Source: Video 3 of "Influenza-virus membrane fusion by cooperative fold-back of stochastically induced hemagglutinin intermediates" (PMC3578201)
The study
The authors film single influenza virions on a supported planar lipid bilayer in a flow cell, lower the pH, and time what each particle does, to learn how the viral hemagglutinin (HA) drives fusion. There are no cells.

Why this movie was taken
It follows Video 2, in which the same lane was taken from pH 7.4 to 5.65 and back to 7.4. Here a different field of that lane is filmed as the pH is dropped to 5.65 again. Virions carry wild-type X31 HA in an otherwise Udorn background. Spots are virions labelled with the lipid dye R18 at a quenching concentration; R18 brightens when diluted into the target membrane. Fluorescein on the bilayer gives a background that dims when pH falls. Buffer flow pushes on the particles; its direction is not stated. One 512 × 512 panel, illuminated area about 160 µm across, no scale bar or clock. Playback is 20× real speed; the exact frame interval is not given (0.5–2 s exposures in the study).

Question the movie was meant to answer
After an earlier low-pH exposure and return to neutral, how do virions behave in position and brightness when the pH is lowered again?

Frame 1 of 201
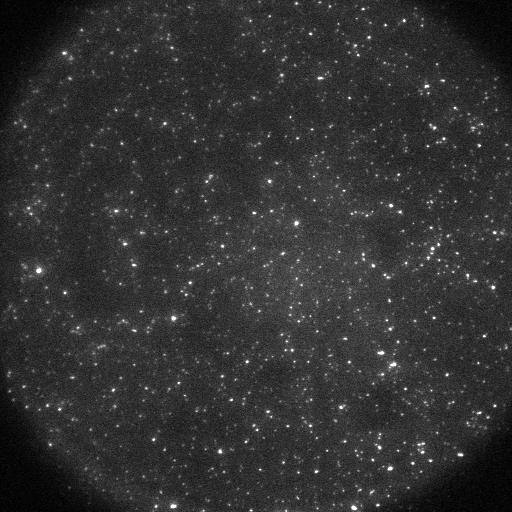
The system is a stripped-down version of influenza entry: single virions docked on a fluid lipid bilayer, with hemagglutinin (HA) as the fusion machine. At neutral pH, HA1 heads normally hold virions through many weak sialic-acid contacts, which buffer flow can push them along. From other work, acid loosens the heads and frees HA2's fusion peptides to insert into the target membrane. Several neighbouring HAs must then fold back together to bring about hemifusion. Insertion should anchor a virion, while hemifusion should let R18 escape and brighten, so position and brightness report different steps.

These virions have already met pH 5.65 once. The second drop asks whether that exposure left HAs engaged, reset or spent, and whether the survivors can still fuse.

Hundreds of virions are still docked, so many particles stayed attached through the first cycle and return to neutral. Most are compact points with little surrounding haze, so no widespread dye release is evident at this instant. The brighter ones could be clumped, more heavily labelled or already partly dequenched. The bilayer's fluorescein gives a faint glow, probably still near neutral, though only later dimming can confirm that. One frame cannot show which virions are mobile or anchored.

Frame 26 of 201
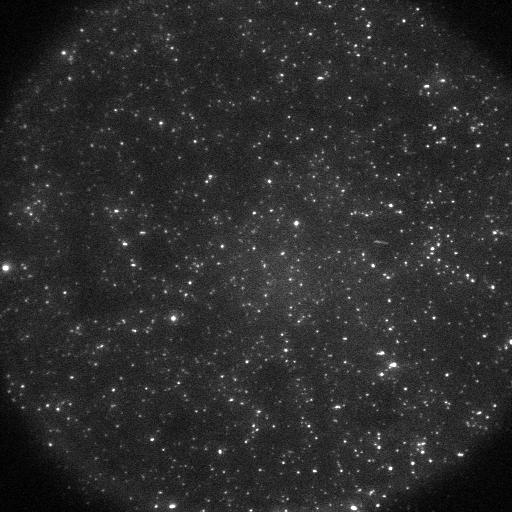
Acid reaches the bilayer quickly: the fluorescein background falls by about 13% between frames 9 and 12, then levels, supporting the earlier guess that the movie began near neutral pH. One virion hemifuses almost at once. Near the centre, a barely visible particle flares at frames 9–10, and its R18 spreads into a haze about 10 µm wide by frame 13 and is nearly gone by frame 16. So fast a start would suit HAs left inserted by the first exposure, but one event could be chance.

Little moves before about frame 6. After that a minority shift in one shared direction, as expected for flow pushing particles on weak, exchanging sialic-acid contacts. One very bright particle, probably a clump, slides roughly 10 µm toward the edge, and a streak looks like a barely attached virion. Most hold: about 84% of the brighter particles in frame 1 still occupy their sites at frame 26. In the movie of the first pH drop (Video 2), roughly a third of particles shift between successive frames as acid arrives; here only a few per cent do.

The stationary majority probably keeps some HA2 anchoring, though tight receptor contacts could also hold virions.

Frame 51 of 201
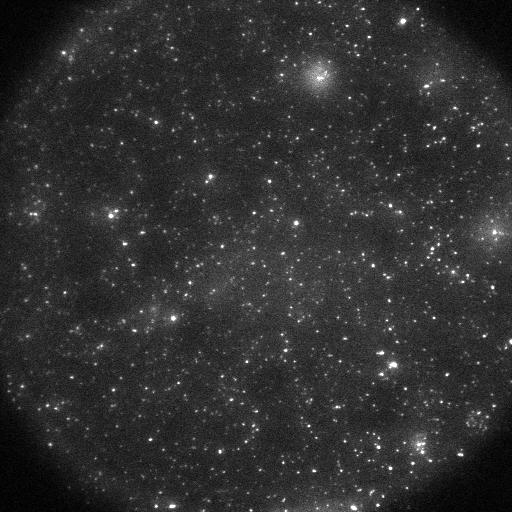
Hemifusion now spreads to a handful of virions, so the early one was not the only survivor with working HA. At the right edge a faint halo at frame 30 thins by frame 38; then a virion touching the same bright particle bursts at frame 41 and a larger halo builds through frame 51. In the upper field an elongated particle, probably two or more virions, releases a little dye at frame 39 and flares at frames 47–48. By frame 51 the flare has thinned to a halo about 15 µm wide, while the compact body keeps its earlier brightness. Other bursts appear at the upper right at frame 43 and left of centre at frame 45. Each burst and spread is R18 dequenching as it enters the bilayer and diffuses among its lipids; the dye shows outer leaflets merging, not a pore opening.

These events are scattered and come tens of frames after the fluorescein levelled, as expected if each virion waits for enough neighbouring HAs to engage and fold back by chance.

Most virions neither move nor release visible dye, so holding position alone does not mean fusion. The streaking virion crosses most of the bilayer by frame 50 at about 4 µm per frame, probably still without an HA2 anchor.

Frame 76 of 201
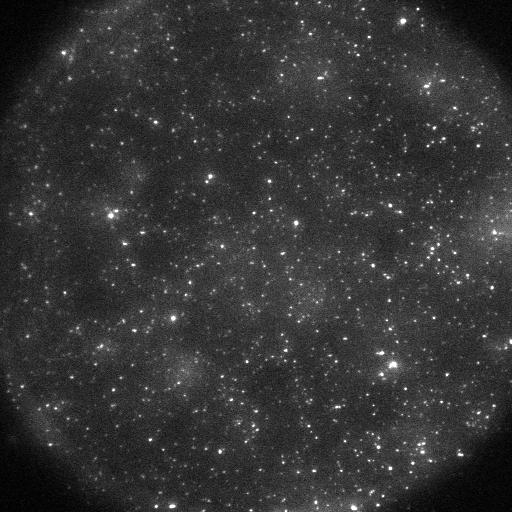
Hemifusion continues one virion at a time, now in several parts of the bilayer. New R18 bursts appear in the bright lower-right group at frames 55–58, near the upper-left edge at frame 57, in the upper-right group at frame 63, and left of centre in the lower field at frame 71. Their timing follows no obvious sweep across the field, which supports chance-limited refolding of neighbouring HAs over a travelling acid front.

The upper-right burst comes from, or from right beside, a bright particle already sitting there, which holds its place against flow. Its flare decays to a broad haze within about five frames, as lipid diffusion dilutes R18, yet a spot as bright as before remains. The earlier upper burst also leaves its compact spot. Either an unfused neighbour stays behind, or the hemifused virion keeps dye in its inner leaflet. The right-edge halo holds nearly steady while others thin, so dye is probably still entering there, through a restricted connection or successive fusions within a clump.

Most virions remain fixed and compact, without visible release, whether slow to assemble enough working HAs or already inactivated.

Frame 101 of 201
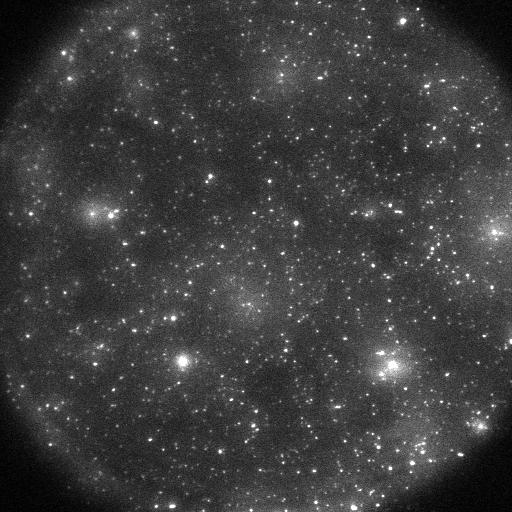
Hemifusion has become clearly more frequent: over a dozen R18 bursts appear across this interval, against a handful in each earlier one. They still arise in scattered places, including the centre by frame 84, the left edge by frame 88 and the lower left at frame 101. A rise after a lag is what a multistep process would give, with several neighbouring HAs having to engage before they fold back together. The fluorescein levelled long before, so slow acidification is a weaker explanation.

The bright lower-right group releases dye again at frame 87 and much more strongly at frames 93–95, then feeds a halo roughly 15–20 µm wide by frame 101. Its core stays bright and its neighbours stay compact, so probably only part of this clump has fused. At the left, the halo centres on a particle beside the brightest spot, showing that adjacent virions fuse independently.

The bursts mostly start at sites where a particle was already sitting, consistent with HA2 anchoring. Most other virions remain fixed without visible release.

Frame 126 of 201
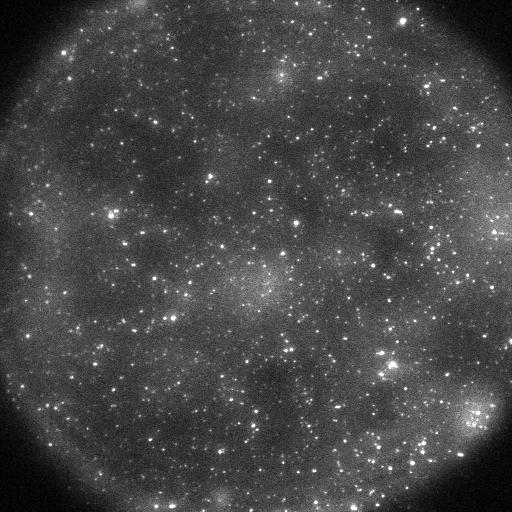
Hemifusion continues at about the same high rate, with staggered R18 bursts through the whole interval and no clear lull. One of the brightest comes near the centre at frame 119 and spreads to a halo more than 12 µm wide by frame 126; another flares at the bottom edge at frame 122.

Most bursts drain quickly: the lower-left virion blazing at frame 101 is only haze by frame 105, as its dye thins among bilayer lipids. The lower-right edge behaves differently. It flares by frame 111, stays near peak until about frame 119 and then relaxes into a halo still studded with compact points, so it probably combines several virions or drains slowly. The larger lower-right group loses much of its halo but not all, and keeps its bright core, supporting partial fusion of a clump. The right-edge particle also keeps its core and halo, while a virion beside it bursts at frame 119.

The bilayer background rises steadily, with overlapping haloes in patches. This fits pooled R18 better than fluorescein recovering at neutral pH, which in the movie of the first drop (Video 2) came as a sharp step. Most other virions remain fixed and compact, without visible release.

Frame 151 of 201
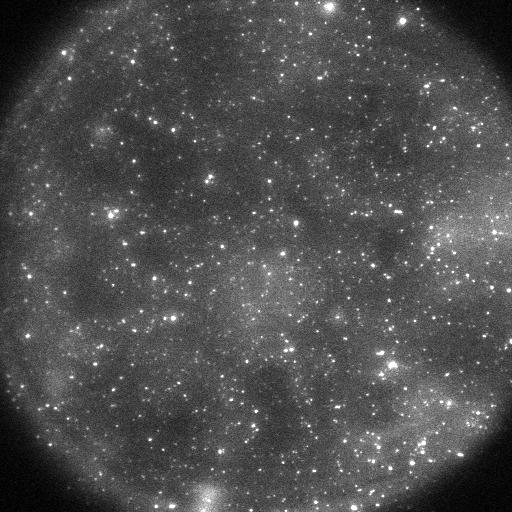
Hemifusion is still running, with scattered new R18 bursts: lower right by frame 130, four close together just below the centre at frames 139–141, and flares at the bottom and top margins by frames 149–151. Such late, scattered firing fits a broad spread of waiting times, with some HA clusters probably needing longer to recruit enough neighbours for fold-back.

The lower-right virion shows an unusually slow release. It flares from a spot inconspicuous at frame 126 and spreads a halo about 13 µm wide by frame 134. Its core is still about half its peak brightness at frame 139 and sinks back to its starting level only around frame 152, whereas most flares halve within two to four frames. A narrower hemifusion connection, a larger virion or a small clump could each slow the drain.

The right-edge haze brightens again at frame 133, and a neighbouring virion bursts at frame 145, so fresh fusions, rather than one endless leak, probably help sustain that patch. Most other virions keep both position and compactness, showing that they can stay held against flow without visible release.

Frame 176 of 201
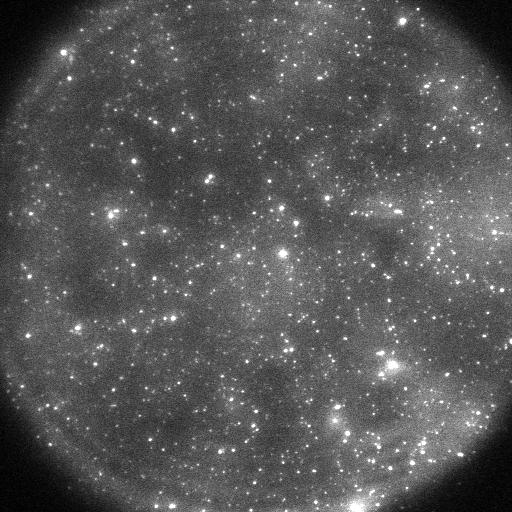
Hemifusion keeps firing virion by virion, and the large lower-right group gives the clearest case of staged release. Its halo, which had faded without vanishing, brightens again at frames 155–163 and once more by frame 176 while the core stays bright. This strengthens the partial-fusion reading: clumped virions probably fuse at different times, each with its own HA cluster.

The flares at the top and bottom margins spread into haze, while fresh bursts arise beside the left group at frame 162 and among the row of virions right of centre at frames 168–170. The latter spreads about 15 µm by frame 176 while compact neighbours remain. A lower-field burst and the bottom-edge flare are still concentrated at frame 176.

Several compact particles become bright and stay bright with almost no halo, and they do so in different ways. Some, as above the centre at frame 153, reach full brightness within a frame or two where little was visible before, and probably landed there. Near the right edge, a bright particle slides about 5 µm with the flow and then stops by about frame 162, so late virions can still be caught. One left of the upper centre brightens over several frames from a faint fixed spot, so it is probably dequenching in place. Most virions remain held without visible release.

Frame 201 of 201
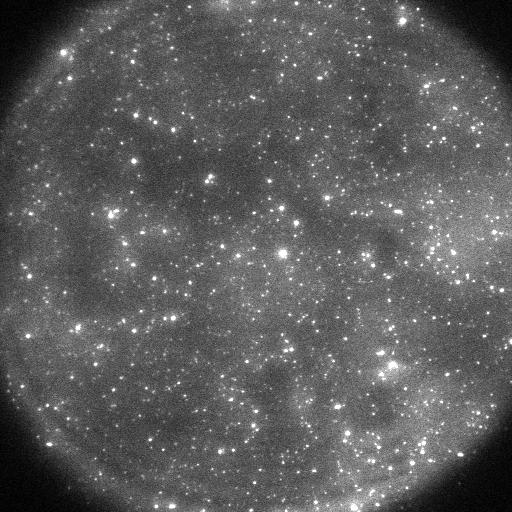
HA fold-back probably keeps driving hemifusion in single virions to the end of the movie. A virion right of the upper centre bursts at frames 180–181, one at the lower left at frames 182–183 and one in the crowded right-hand patch at frame 193. The last shrinks to a compact point by frame 197, and a top-edge flare then appears. The large lower-right group releases yet more dye around frame 198, its latest of several steps. The lower-field burst fades by about frame 184 and the bottom-edge flare by frame 201, as R18 thins into the bilayer.

The compact particles that brightened earlier mostly stay bright without haloes, as expected of virions that landed and held, or of dye trapped in place, rather than of a steady drain.

Overall, about four in five of the brighter particles seen in frame 1 still occupy their sites, and a subset hemifuses on re-acidification. The first exposure therefore left fusion-competent HA, though the movie cannot show whether already-inserted HAs were used or new ones recruited. The compact majority may be waiting, short of cooperating neighbours, or inactivated; some may already have hemifused and kept part of their dye.

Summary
Influenza HA first holds virions on sialic-acid receptors. From other work, acid frees HA2 fusion peptides to insert into the target membrane, and several neighbouring inserted HAs then fold back together to merge the outer leaflets [PMC4755761]. The fluorescein dims at frames 9–12, marking acid arrival. Little moves before about frame 6; after that a minority drift with flow, including one bright particle that slides about 10 µm and a loosely held virion that crosses most of the field by frame 50. Most virions hold their places.

R18 release begins with a single virion at frames 9–10, as acid arrives. A handful of bursts follow by frame 51 and more by frame 76; then roughly 12–19 clear bursts occur in every 25 frames to the end, with a slight late decline. In all, about 90 clear bursts come from a field of about 900 particles. A typical virion flares, halves its brightness within two to four frames and spreads a halo 10–20 µm wide as its dye dilutes among bilayer lipids. Accumulated R18 probably explains the steady, uneven brightening of the bilayer. Most particles never release visible dye.

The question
On re-acidification, most virions keep their positions against flow, and a subset brightens sharply and releases R18, one virion at a time. About 84% of the brighter particles in frame 1 are still at their sites at frame 26, and 79% at frame 201. In the movie of the first drop in this lane (Video 2), roughly a third of particles shift between successive frames as acid arrives; here only a few per cent do. So virions that were once arrested are not set loose by a second acid pulse. The first exposure also did not use up all fusion-competent HA.

The movie answers the behavioural question clearly but the mechanism only partly. Persistent holding fits HA2 anchors that survived neutral pH, but strong receptor binding and washing away of weakly held virions in the first round are not excluded. The movie cannot separate retained HA intermediates from newly triggered ones.

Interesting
1. Compactness does not prove that a virion is unfused. After most bursts, a compact spot nearly as bright as before remains at the site. It may be an unfused neighbour, or a hemifused virion retaining dye in its inner leaflet. Other compact particles appear abruptly at nearly dark sites (frames 142–195) and probably landed late; one is seen sliding in near the right edge and stopping by about frame 162. Confidence in the persistence is high, in its cause low. Test: two-colour virions with separate membrane and content dyes.

2. The large lower-right group releases dye in at least five steps (frames 55, 87, 93, 155–160 and 198), its halo fading between them while its core stays bright. The right-edge patch is similar (frames 30, 41, 100, 133). Clumped virions probably fuse independently. Confidence is moderate. Test: correlative electron microscopy and mixed populations carrying different lipid dyes.

3. Over about 54 frames after the dimming, this field gives 11 clear bursts, against 26 in Video 2 over a similar stretch of its first exposure, if both movies share a frame interval. The quickest virions may have fused the first time, leaving a slower or partly inactivated population. In Video 2, bursts almost cease within a few frames of the return to neutral, so fold-back seems to need continuing acid. Confidence is low to moderate, as these are two different fields. Test: follow one field through both exposures with local pH recorded.

